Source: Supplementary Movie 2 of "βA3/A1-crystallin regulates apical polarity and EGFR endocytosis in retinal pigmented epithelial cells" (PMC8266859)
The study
The authors use mice with Cryba1, the gene for βA3/A1-crystallin, knocked out only in the RPE (Cryba1 cKO), and floxed controls, to test what this protein does in RPE cells, including in clathrin-mediated endocytosis.

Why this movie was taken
It shows the knockout; Supplementary Movie 1 is the floxed control. A live RPE flatmount from a 2-month-old cKO mouse was infected with adenoviruses carrying FAP-tagged clathrin light chain A (made fluorescent by a far-red dye) and LifeAct-TagGFP2 (F-actin), serum-starved, then given 50 ng/mL EGF. The apical side was pressed gently to the coverslip and imaged by TIRF (100x objective), which lights only a thin layer at that surface. Single greyscale panel; white puncta are clathrin-coated pits. F-actin is not evident as a separate colour. Stated timing: one image per second for 15 min; about half the file's frames seem to be repeats, so the true step per frame is uncertain. No clock or scale bar.

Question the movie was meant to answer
How do clathrin-coated pits at the apical membrane behave over time after EGF in RPE lacking Cryba1?

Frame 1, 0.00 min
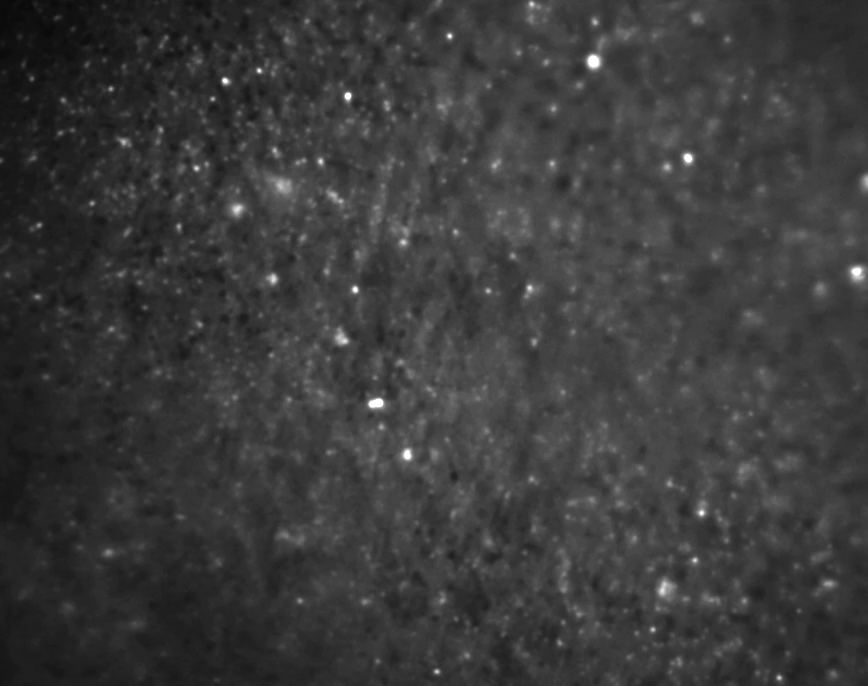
The retinal pigmented epithelium is a single sheet of pigmented cells whose apical membrane, folded into microvilli, normally faces the photoreceptors and takes up receptors and other cargo by clathrin-mediated endocytosis. In this pathway adaptors such as AP2 gather cargo and recruit clathrin triskelia, the lattice bends the membrane into a pit, and dynamin and often actin help release a vesicle that then uncoats. In cultured cells, a productive pit usually lasts from tens of seconds to a couple of minutes. EGF binding sends EGF receptor into this route, so the experiment asks whether pits still assemble and leave normally without βA3/A1-crystallin.

At the start, the apical surface already carries many clathrin assemblies. Tagged light chain marks numerous small, dim puncta, probably individual pits, over a haze of unassembled or deeper clathrin. A few much brighter spots, including an elongated pair, are too intense for typical single pits; they could be clustered pits, flat plaques, clathrin on endosomes near the surface, or aggregated probe. Small dark specks may be melanosomes. Puncta are crisp in some regions and blurred in others, probably because the tissue touches the coverslip unevenly, so local density is not a safe measure of pit number. One frame cannot show turnover or a defect.

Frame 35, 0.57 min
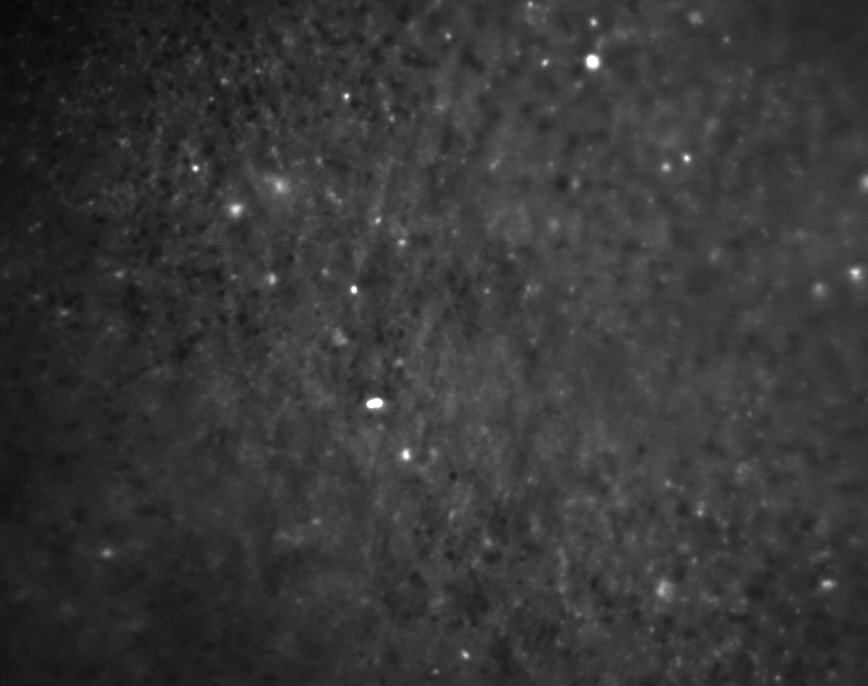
The dimmer clathrin assemblies on the apical membrane lose nearly half their signal over this interval, while only a few new ones form. The loss is smooth and shared across distant regions, whereas independent pits would finish at different times and be replaced, so it doesn't look like a wave of EGF-driven internalization. Photobleaching of the thin illuminated layer probably contributes. But the haze falls only about 6% and some bright spots hold or gain signal, so bleaching would have to act mainly on coats that exchange little clathrin; real coat loss after EGF or pressing on glass is also possible. Dark specks stay sharp, which argues against a large loss of focus. The floxed control movie shows a similar early decline, so it isn't specific to the knockout.

Assembly has not stopped in these knockout cells. One punctum emerges gradually in the upper central region and brightens through the interval, and others appear beside the brightest upper spot and near the lower edge. This is what recruitment of tagged clathrin to new pits would look like, though arrival of clathrin-bearing vesicles is possible. The elongated pair and several other bright spots stay in place, favouring long-lived plaques, clusters or aggregates over rapidly turning-over pits.

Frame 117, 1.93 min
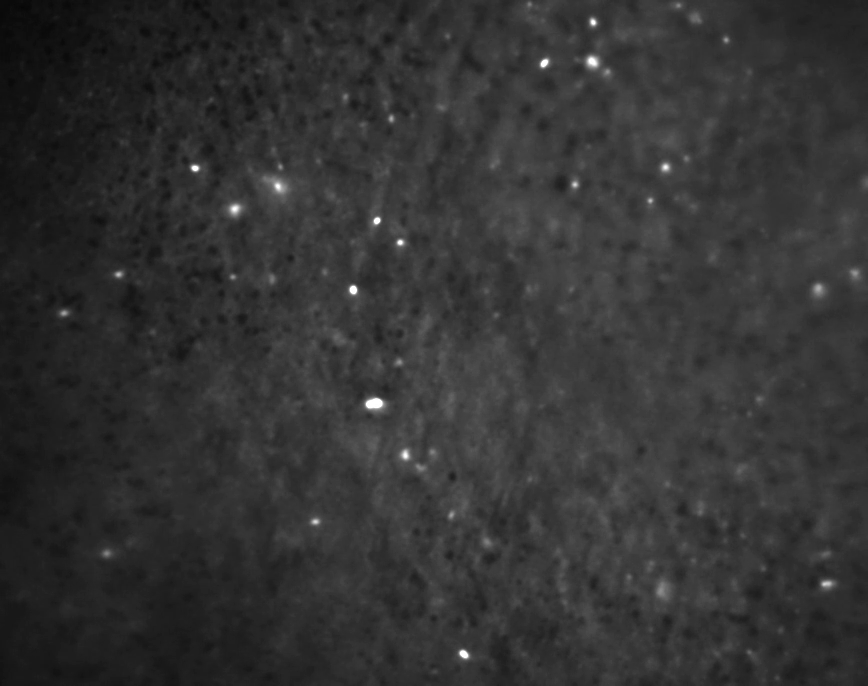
Some sites on the apical membrane now gain clathrin independently, which points to local assembly against the general fading. A punctum above centre brightens strongly by about 1.2 min, then levels off and dims slightly without disappearing. Its neighbour builds more slowly, and others grow near the left and lower edges and beside the brightest upper spot. Meanwhile, a punctum near the top and one at upper right fade almost to background, but they do so smoothly over more than a minute, in step with most other early puncta. Their loss therefore can't be read as vesicle departure; bleaching or slow coat loss would look the same.

The growing sites stay in place and many last more than a minute, so clathrin is arriving faster than it leaves. They may be slow-maturing pits or plaques, though closer membrane contact could also raise the signal. The brightest upper spot shrinks and dims, which argues against it being a fixed aggregate, though bleaching could contribute. The fine puncta keep fading. Slow turnover would fit an endocytic defect, but only the control can show that.

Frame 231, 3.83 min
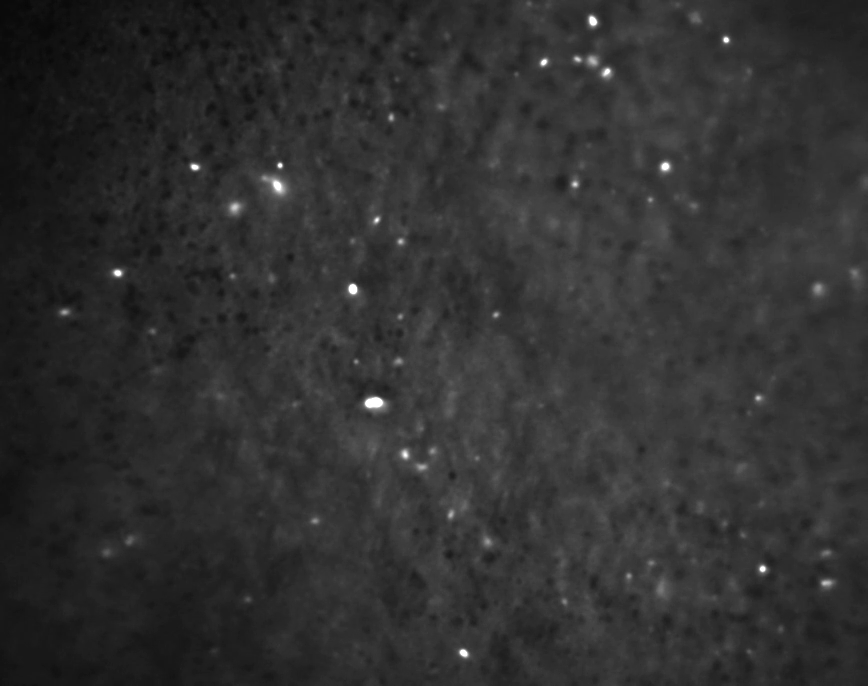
Clathrin keeps redistributing among sites on the knockout apical membrane, with new assemblies growing while older ones decline. A punctum near the lower right rises from almost nothing at about 2.6 min to one of the brighter spots by 3.8 min. Others strengthen right of centre, at the left edge and near the upper right, and a compact one grows beside the bright upper-left patch. Because they brighten in place while neighbours fade, local recruitment is likelier than a shift in focus, and bleaching has not exhausted the tagged pool.

The two puncta above centre that had been growing now dim together over more than a minute, yet remain visible. Scission followed by uncoating usually removes a pit's signal within seconds to tens of seconds, so this looks more like gradual coat loss or bleaching than vesicle departure. The brightest upper spot keeps weakening as small neighbours grow, probably a cluster of separate assemblies. The elongated pair persists, as a plaque or aggregate would. The uncertain frame interval makes these durations provisional.

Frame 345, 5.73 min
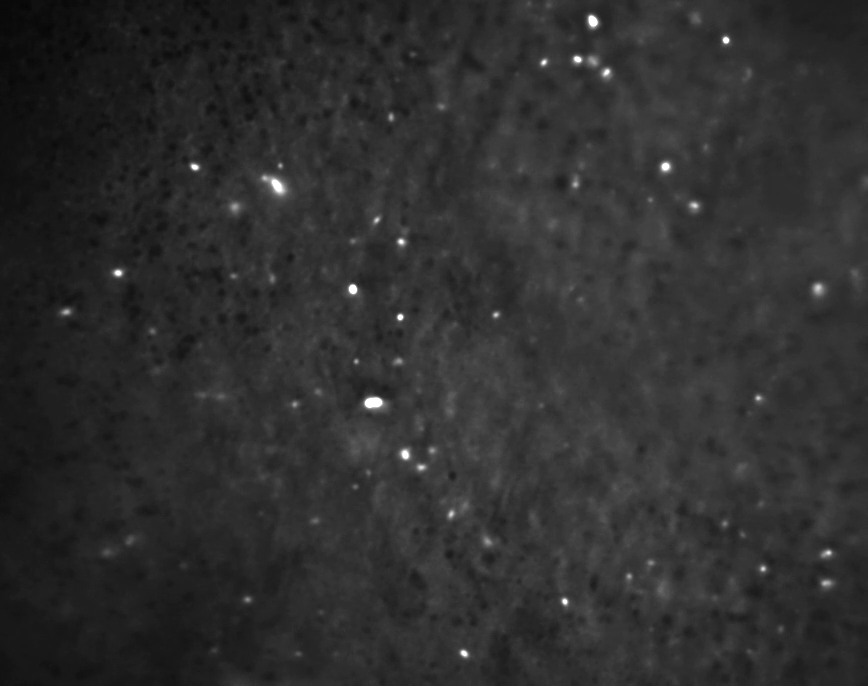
Single clathrin assemblies in the knockout cells now go through a rise and fall in place, as expected if coats are built and then lost. A small punctum just above the elongated pair gains clathrin until about 4.8 min, then drops to about half its peak by 5.7 min. The compact one beside the upper-left patch also falls to about half, and the lower-right site that grew before 3.8 min to about two-thirds; all three are still visible. These declines take roughly a minute or more, so they don't show the abrupt loss expected from scission and rapid uncoating, which takes about 6-10 s in cultured cells [PMC2731173]. Gradual coat disassembly or slow inward movement is possible.

Recruitment continues elsewhere: a site farther above the pair brightens steadily and stays bright, and others strengthen in the upper cluster, at upper right and near the lower edge. One of the two puncta above centre that had been dimming now regains clathrin, so a site can recruit again without first emptying. These opposite changes in nearby sites can't come from bleaching alone. The elongated pair barely changes, so long-lived clathrin structures or aggregates coexist with dynamic ones. Whether the slow cycle reflects βA3/A1-crystallin loss needs the control.

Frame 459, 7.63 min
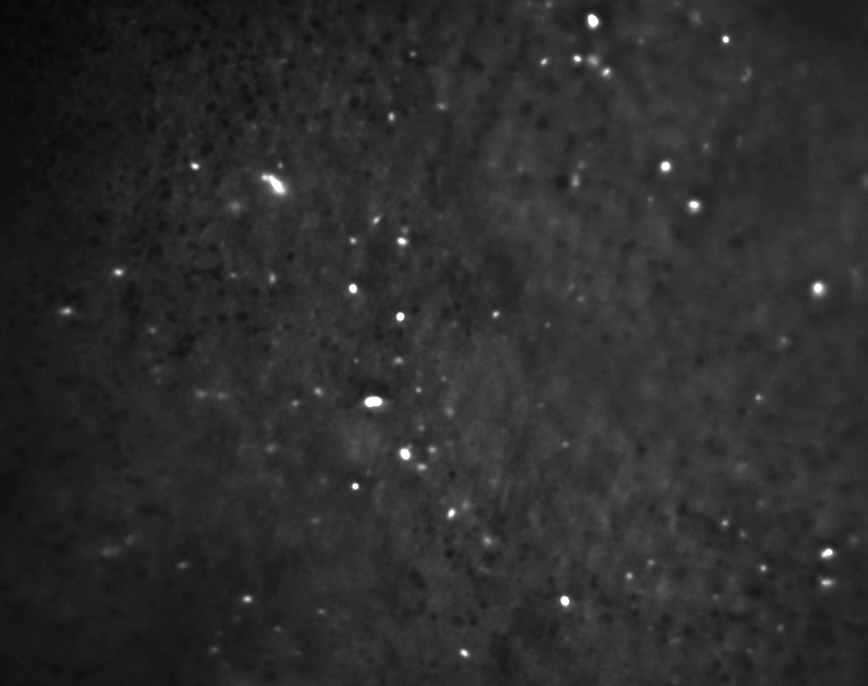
Clathrin recruitment continues in the knockout cells, and this interval shows more slow growth at fixed sites than loss. The clearest case lies below the elongated pair: a barely visible punctum gains signal steadily from about 6 min and is compact and bright by 7.6 min, still with no decline. Such a gradual rise in place fits progressive coat assembly, though on this provisional clock it's slower than most productive pits in cultured cells. Faint new puncta also appear right of centre. Two established sites at upper right and one near the lower-right edge brighten, and a small assembly strengthens against the upper-left patch.

Other sites lose clathrin gradually: two at left, one in the lower right, and the faint remnant above the pair, now almost gone. None vanishes abruptly, so vesicle release isn't evident here. The pair still looks unchanged, but it appears saturated, so exchange of clathrin within it could be hidden; its apparent stability is weaker evidence for a plaque or aggregate than I suggested earlier.

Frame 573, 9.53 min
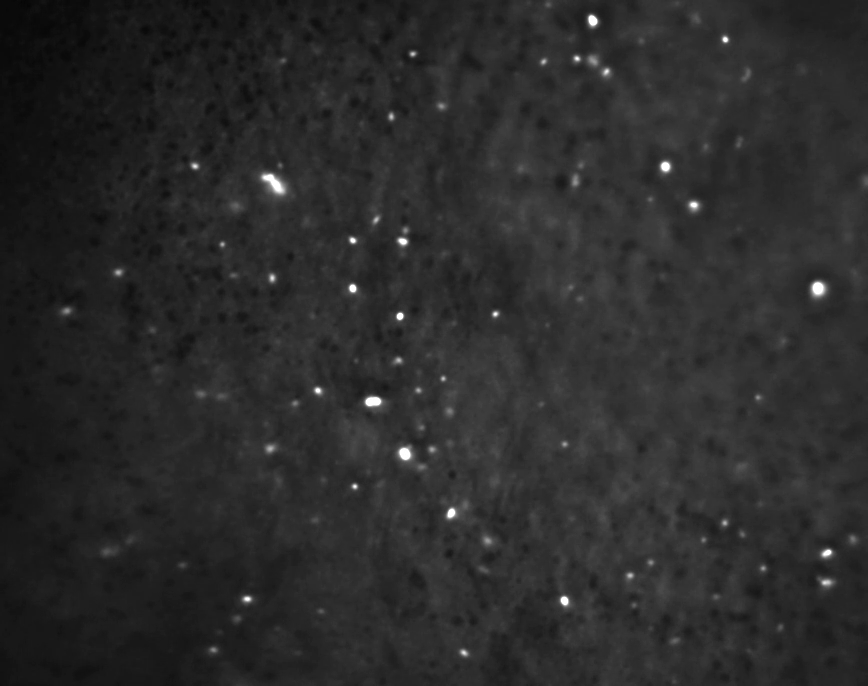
Two neighbouring clathrin coats in the knockout cells rise and begin to fall in turn, just right of the elongated pair. One gains clathrin until about 8.2 min, then loses about a third of its peak and levels off near 9.4 min, still clearly present. The other emerges from background near 7.8-8.0 min, peaks around 9.0 min and is down to about 60% by 9.5 min. Their staggered peaks, so close together, point to separate coats recruiting clathrin rather than a focus shift. Assembly takes about a minute, similar to a whole pit lifetime in cultured cells (about 60 s), but the falls lack the final 6-10 s uncoating seen there [PMC2731173]. The levelling of the first fits a coat that stops short of release, although an abortive coat losing part of its clathrin is possible.

Other sites recruit clathrin more slowly and stay, including puncta left of the pair and above it, a new one toward the upper-left patch, and the large spot near the right edge. The site below the pair, still growing at 7.6 min, now loses clathrin gradually. Minutes after EGF, assembly clearly persists without βA3/A1-crystallin.

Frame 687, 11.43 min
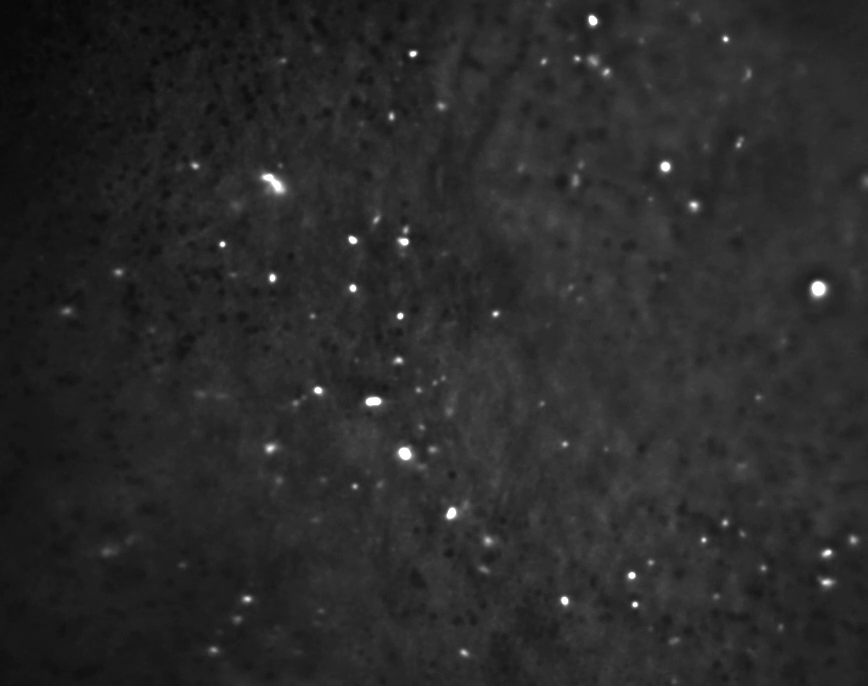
The knockout apical membrane keeps starting clathrin coats while others slowly decline, more than ten minutes into the recording. Two neighbouring sites toward the lower right recruit clathrin on different schedules: one gains steadily from the start of the interval, while the other stays faint until about 10.2 min, then brightens to a compact spot by 11.1 min. Sites left of centre and near the upper edge also strengthen, while others close by dim, so local recruitment explains this better than a change in membrane contact.

The coat right of the elongated pair that peaked near 9.0 min drops to under 40% of its peak by about 10.5 min and then lingers, faint but visible. A very faint new punctum appears beside it from about 10.5 min, perhaps renewed assembly at a favoured patch. The site below the pair, which began growing near 6 min, has lost about half its clathrin but remains distinct, so its cycle is still unfinished after five minutes on this provisional clock. These coats build faster than they empty, and neither decline shows scission.

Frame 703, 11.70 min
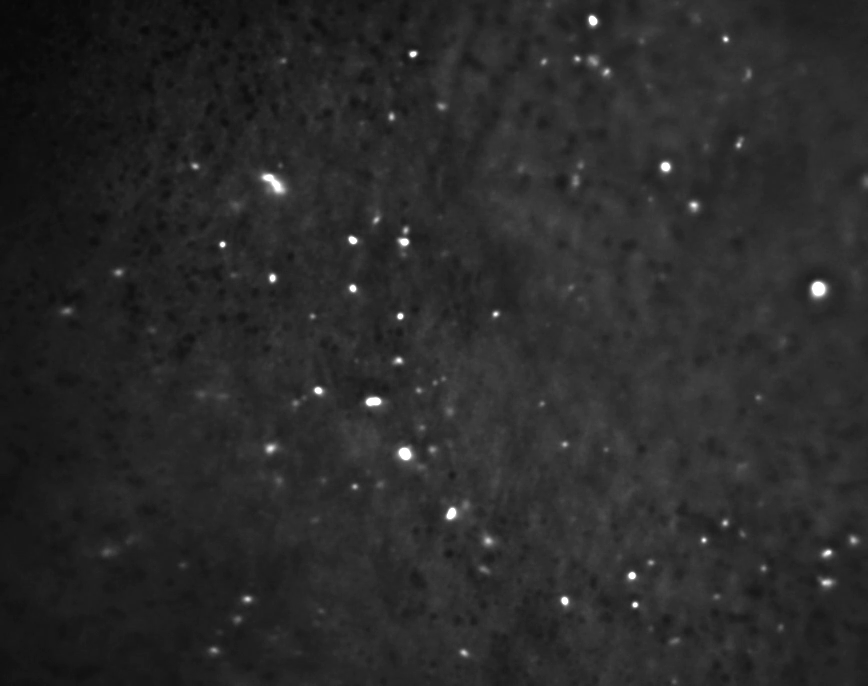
The clathrin coats on the knockout apical membrane hold nearly steady over this short interval, about 16 seconds on the provisional clock. The two sites toward the lower right that had been recruiting clathrin keep their signal, as do the brighter puncta around the elongated pair. The faint ones beside it change no more than the background flickers, and I see no clear new coat or abrupt loss.

That stillness is mildly informative. If most of these dozens of visible sites were pits lasting one to two minutes and out of step with each other, several should start or finish in 16 seconds. The brighter population is therefore probably dominated by slower coats, plaques or clusters, with the shorter cycles seen earlier a minority. Two cautions apply: repeated frames may make the real interval shorter, and brief, dim pits may be lost in the haze after bleaching. Stability alone doesn't show stalled endocytosis; the floxed control would have to turn over faster.

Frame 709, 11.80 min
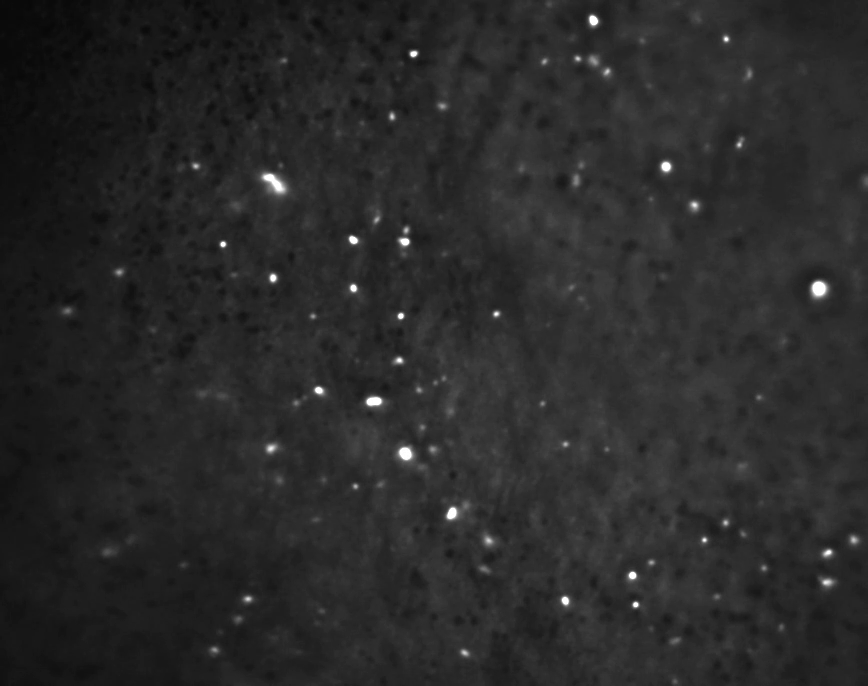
The knockout cells show no clear turnover of clathrin coats over these few seconds; the same assemblies are present at the end as at the start. Many central and left-hand puncta dim and spread together, then regain their brightness and positions within about four nominal seconds. Synchronous loss and rebuilding of coats that fast is implausible, so this is a brief focus shift, not uncoating or a burst of endocytosis.

The shift does show that the apical surface is tilted or uneven: as the left and centre blur, dark specks toward the right sharpen, and a clathrin punctum at upper right becomes more compact. Some of the large round spots on the right are therefore enlarged by lying out of focus. A focus shift can move clathrin signals in opposite directions in different regions, but it acts on whole regions within seconds, unlike the slow, staggered recruitment at single sites. Nothing here distinguishes slowed turnover from normal behaviour.

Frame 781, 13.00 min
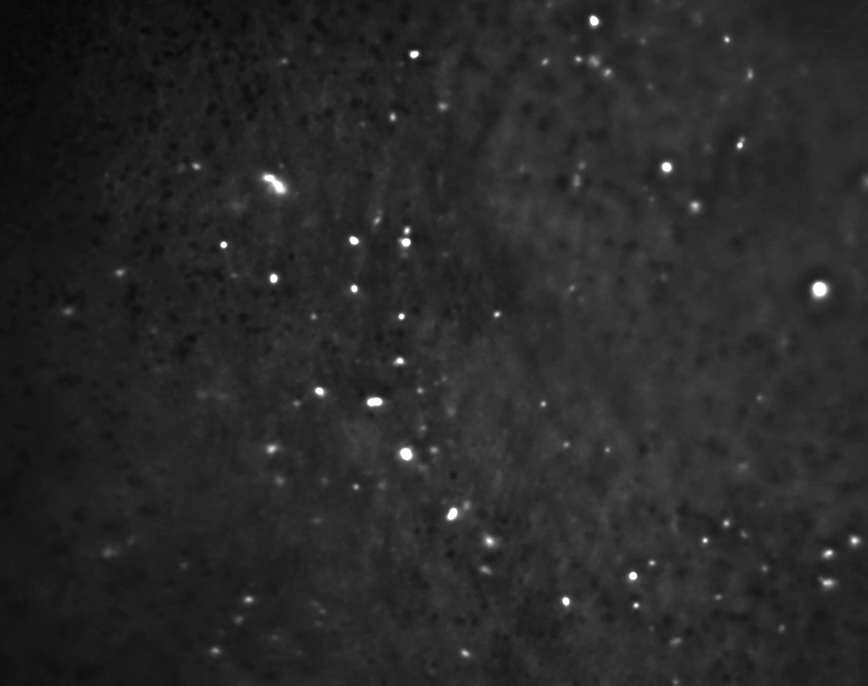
Most clathrin assemblies in the knockout cells persist through this interval, while a few at the edge of visibility keep cycling. Just above a bright punctum in the upper centre, a small neighbour gains clathrin gradually and becomes distinct by 13.0 min. Lower right, the smaller of two adjacent puncta loses signal while its partner stays bright, and the faint puncta right of the elongated pair fade toward the haze. Because close neighbours behave differently, local coat gain and loss explain these changes better than focus does. All are gradual, so again no scission is evident.

Persistence over a nominal 72 seconds is stronger evidence than the earlier 16-second stillness: a population dominated by unsynchronized pits lasting one to two minutes should have been largely replaced. The bright sites are therefore probably long-lived plaques, clusters or stalled coats, although repeated frames could shorten the true interval. Whether loss of βA3/A1-crystallin prolongs them requires lifetimes from the floxed control.

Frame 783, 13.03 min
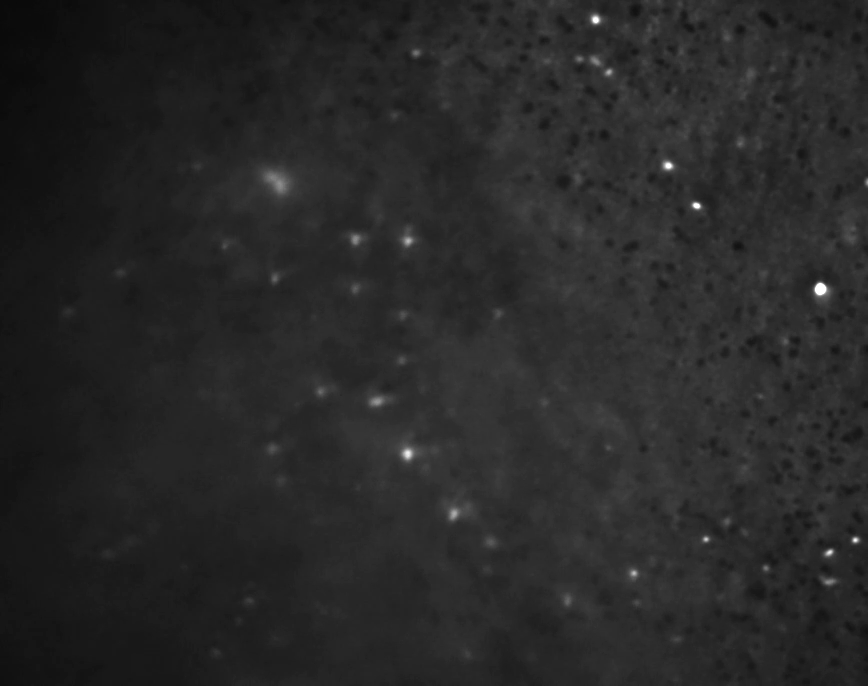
The clathrin coats in the knockout cells have probably not disassembled here; the focal plane has moved relative to a tilted or uneven apical surface, as it did near 11.8 min but more strongly. Within about two nominal seconds, central and left-hand assemblies dim and spread together but keep their positions. Simultaneous uncoating across distant sites would not leave blurred remnants in place. Toward the right, dark specks, probably melanosomes, sharpen, and one diffuse clathrin spot becomes compact.

The shift also hints at clathrin lying at several depths. At upper right, some puncta fade while others close by sharpen, so they may sit at different heights along the folded apical membrane, or some may be on endosomes beneath it. The large spot near the right edge also shrinks, so part of its size was blur. This interval says nothing about turnover without βA3/A1-crystallin, and losses here shouldn't count as pit lifetimes.

